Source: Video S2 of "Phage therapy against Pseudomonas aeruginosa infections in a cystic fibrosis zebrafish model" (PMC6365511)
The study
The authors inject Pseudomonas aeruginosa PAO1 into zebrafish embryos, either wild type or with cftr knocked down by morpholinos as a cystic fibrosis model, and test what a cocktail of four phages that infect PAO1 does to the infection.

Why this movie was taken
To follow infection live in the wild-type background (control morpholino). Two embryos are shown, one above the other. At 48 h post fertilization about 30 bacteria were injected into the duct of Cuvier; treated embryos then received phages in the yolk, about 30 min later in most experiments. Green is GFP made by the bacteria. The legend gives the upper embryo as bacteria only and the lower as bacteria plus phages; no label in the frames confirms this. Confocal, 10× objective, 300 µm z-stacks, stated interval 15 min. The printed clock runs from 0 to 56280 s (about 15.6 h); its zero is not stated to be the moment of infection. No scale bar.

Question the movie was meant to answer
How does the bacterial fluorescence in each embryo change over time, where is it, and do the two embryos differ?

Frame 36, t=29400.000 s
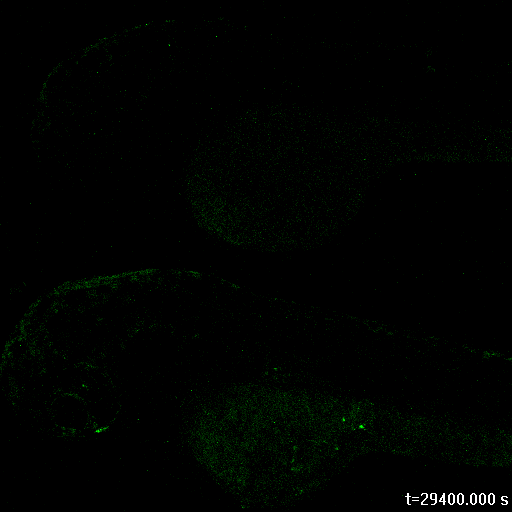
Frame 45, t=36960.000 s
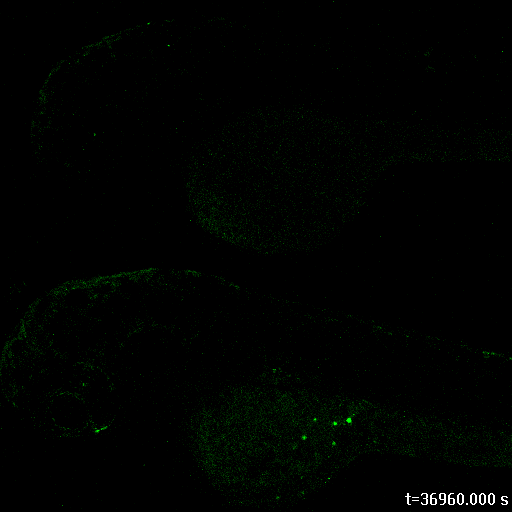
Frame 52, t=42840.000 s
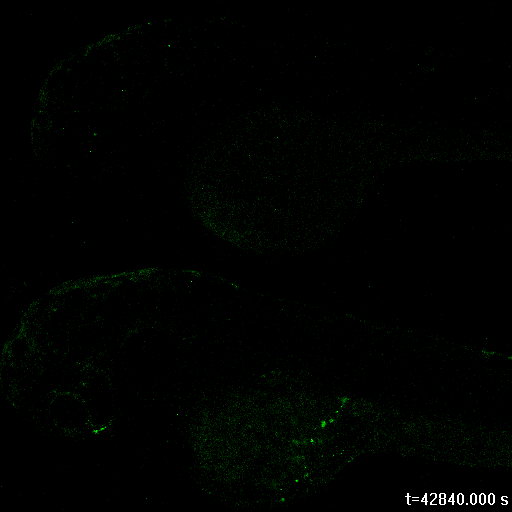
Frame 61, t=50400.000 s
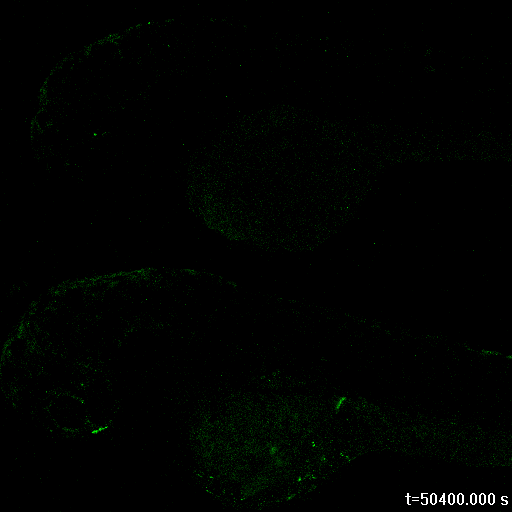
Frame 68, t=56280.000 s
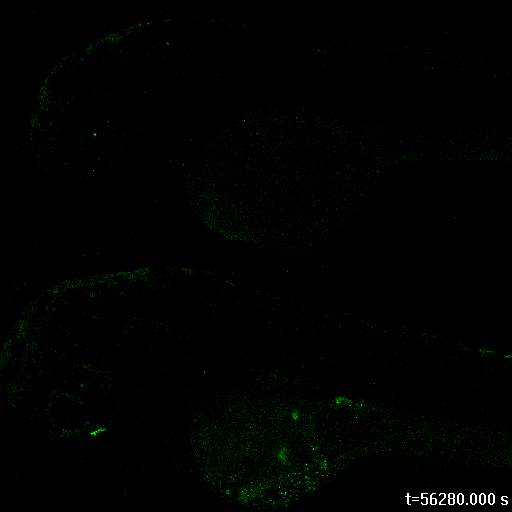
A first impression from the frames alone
Signal comes to outline a dark compartment at the rear of the yolk. Seen: the chain at frame 52 crosses the yolk obliquely, with much weaker yolk signal behind it. The dorsal bar that follows lies roughly in line with the chain. By frames 66 to 68 the bar has turned into a row along the dorsal edge while specks lie along the ventral and rear edges, so the dim region is partly framed by signal. Inference: foci are not placed at random but follow an anatomical border, such as a vessel on the yolk, the edge of retracting yolk, or a tissue growing over the yolk and hiding its glow. The early dark gap may be the start of the same structure. Bacteria or phagocytes held at a vessel wall would fit, as would pigment cells following the border.

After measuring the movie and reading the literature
Bright infection spots lie around a dim yolk gap
In one infected zebrafish embryo, bright spots, most likely bacteria, came to lie partly around a dim patch at the back of the yolk, but the patch was there before them and the pictures cannot tell whether the spots follow a border or are simply clustered elsewhere.

The lower embryo of Video S2 does have a dim patch at the rear of the yolk, with bright spots in front of, above and below it late in the movie. Whether the spots follow an anatomical border cannot be told, and the key tests (brightfield, vessel or membrane marker, depth, uninfected sibling) cannot be run on this file.

Several measurements go against the outline idea. Spots are not concentrated at the patch edge. They lie near it in only 6-7 of 12 sectors. In frames 50-68 only 2 of 168 detections, from 24 sites, fall in the patch core, but one third of 230 equal boxes elsewhere in the yolk are as empty, so clustering alone could leave it bare. The oblique chain is brief: four dorsal spots at frame 52 fit a line to 1.5 px, the whole rear set does not, and nearby frames differ. The bar does not grow out of the chain. It is a separate spot at frame 50 and stays put while the leading spot moves forward. It does turn from oblique to horizontal in frames 65-68, as the first reader said.

The patch is older than the spots. It is dim in frames 1-8, partly fills by 27-34, then drops to about a third of yolk brightness. While filled, in frames 20-40, it held 38 of 79 rear detections, more than any other box. Spots and glow then both left. That fits a yolk border shifting forward, but my first correlation between edge and leading spot (0.91, seven points) proved fragile: step-to-step values run from -0.18 to 0.51, and one setting gives 0.19-0.27. Two independent forward drifts would look the same. I hold a moving yolk border as the likeliest account, at about 0.45, with plain clustering next at about 0.3.

In Video S3 one of two embryos gains a dim yolk disc with bacteria massed beside it, in another place and shape.

The paper shows this embryo, gap and bar included, in Fig 3c at 18 hpi, without comment in the text read. There it is the upper embryo, labelled bacteria only. The Video S2 legend calls the lower embryo phage-treated, so the two disagree, and this embryo is probably untreated. Pigment is unlikely because PTU was used. Blood-borne Legionella growing above and below the yolk membrane is the nearest published case; what is left as new is one embryo's gap and the spots' place beside it, a small point. The legend mismatch matters more to readers of this movie.

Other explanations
1) Clustering or chance alignment in projection, no relation to any border: about 0.3. For: no edge enrichment, one third of equal yolk boxes are as empty, brief chain. Against: the change from 38 of 79 to 2 of 168.
2) Vessel on the yolk, with bacteria or phagocytes held in it: about 0.15. For: bacteria were put in the circulation; the stationary oblique bar fits a short vessel or cell on an edge. Against: chain members move tens of px; no vessel marker.
3) Tissue growing over the yolk and hiding its glow: about 0.07. Against: gap present at frame 1, shrinks, then grows.
4) Pigment cells, phage injection wound or others: about 0.03. Against: PTU was used; foci absent from the sibling yolk; Fig 3c labels this embryo bacteria only.
Bleaching, focus change and whole-body drift do not account for the local loss; local rolling of the yolk is not excluded.

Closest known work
Nearest: PMC10194968 (opened, passages). Blood-borne Legionella pneumophila crosses yolk vessels and grows as aggregates above and below the zebrafish yolk cell membrane. Same: bacteria from blood ending at the yolk and growing there. Different: species, age (72 hpf), no moving dim gap in the passages read. Left as new: only the dim gap at the ball/extension junction and the spots' changing position relative to it, in one embryo.
PMC6365511 (source, opened): shows the same embryo in Fig 3c without comment on the gap.
PMC10740789 (opened, passages): yolk and pericardial edema after P. aeruginosa injection, a possible cause of a dim space; not tied to bacterial position there.
PMC4585009 (opened, passages): GFP Staphylococcus aureus within phagocytes in circulation and yolk sac; different species and question.
PMC10943088, PMC7801371, PMC8515127, PMC9520727: seen in search only, not opened.

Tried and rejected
Foci enriched at the gap edge: not found. Avoidance of the gap as exceptional: not shown, 0.33 of other boxes as empty. Edge and leading focus locked together: first r = 0.91, but step correlations -0.18 to 0.51 and one setting at 0.19-0.27, so dropped as proof. Bar as successor of the chain: rejected. Newly formed compartment: rejected. Bleaching and whole-body drift as causes of the local loss: rejected. The early low-intensity gap mask, which includes the ventral rim, showed no steady avoidance: 0.17, 0.32 and 0.44 of foci vs 0.34 of area in the last three windows. Ventral specks hugging the outline: weak, median 14 vs 18 px. In frames 27-34 the gap mask leaked into the ventral rim; its area was not used. Video S3 disc mask failed before frame 27.

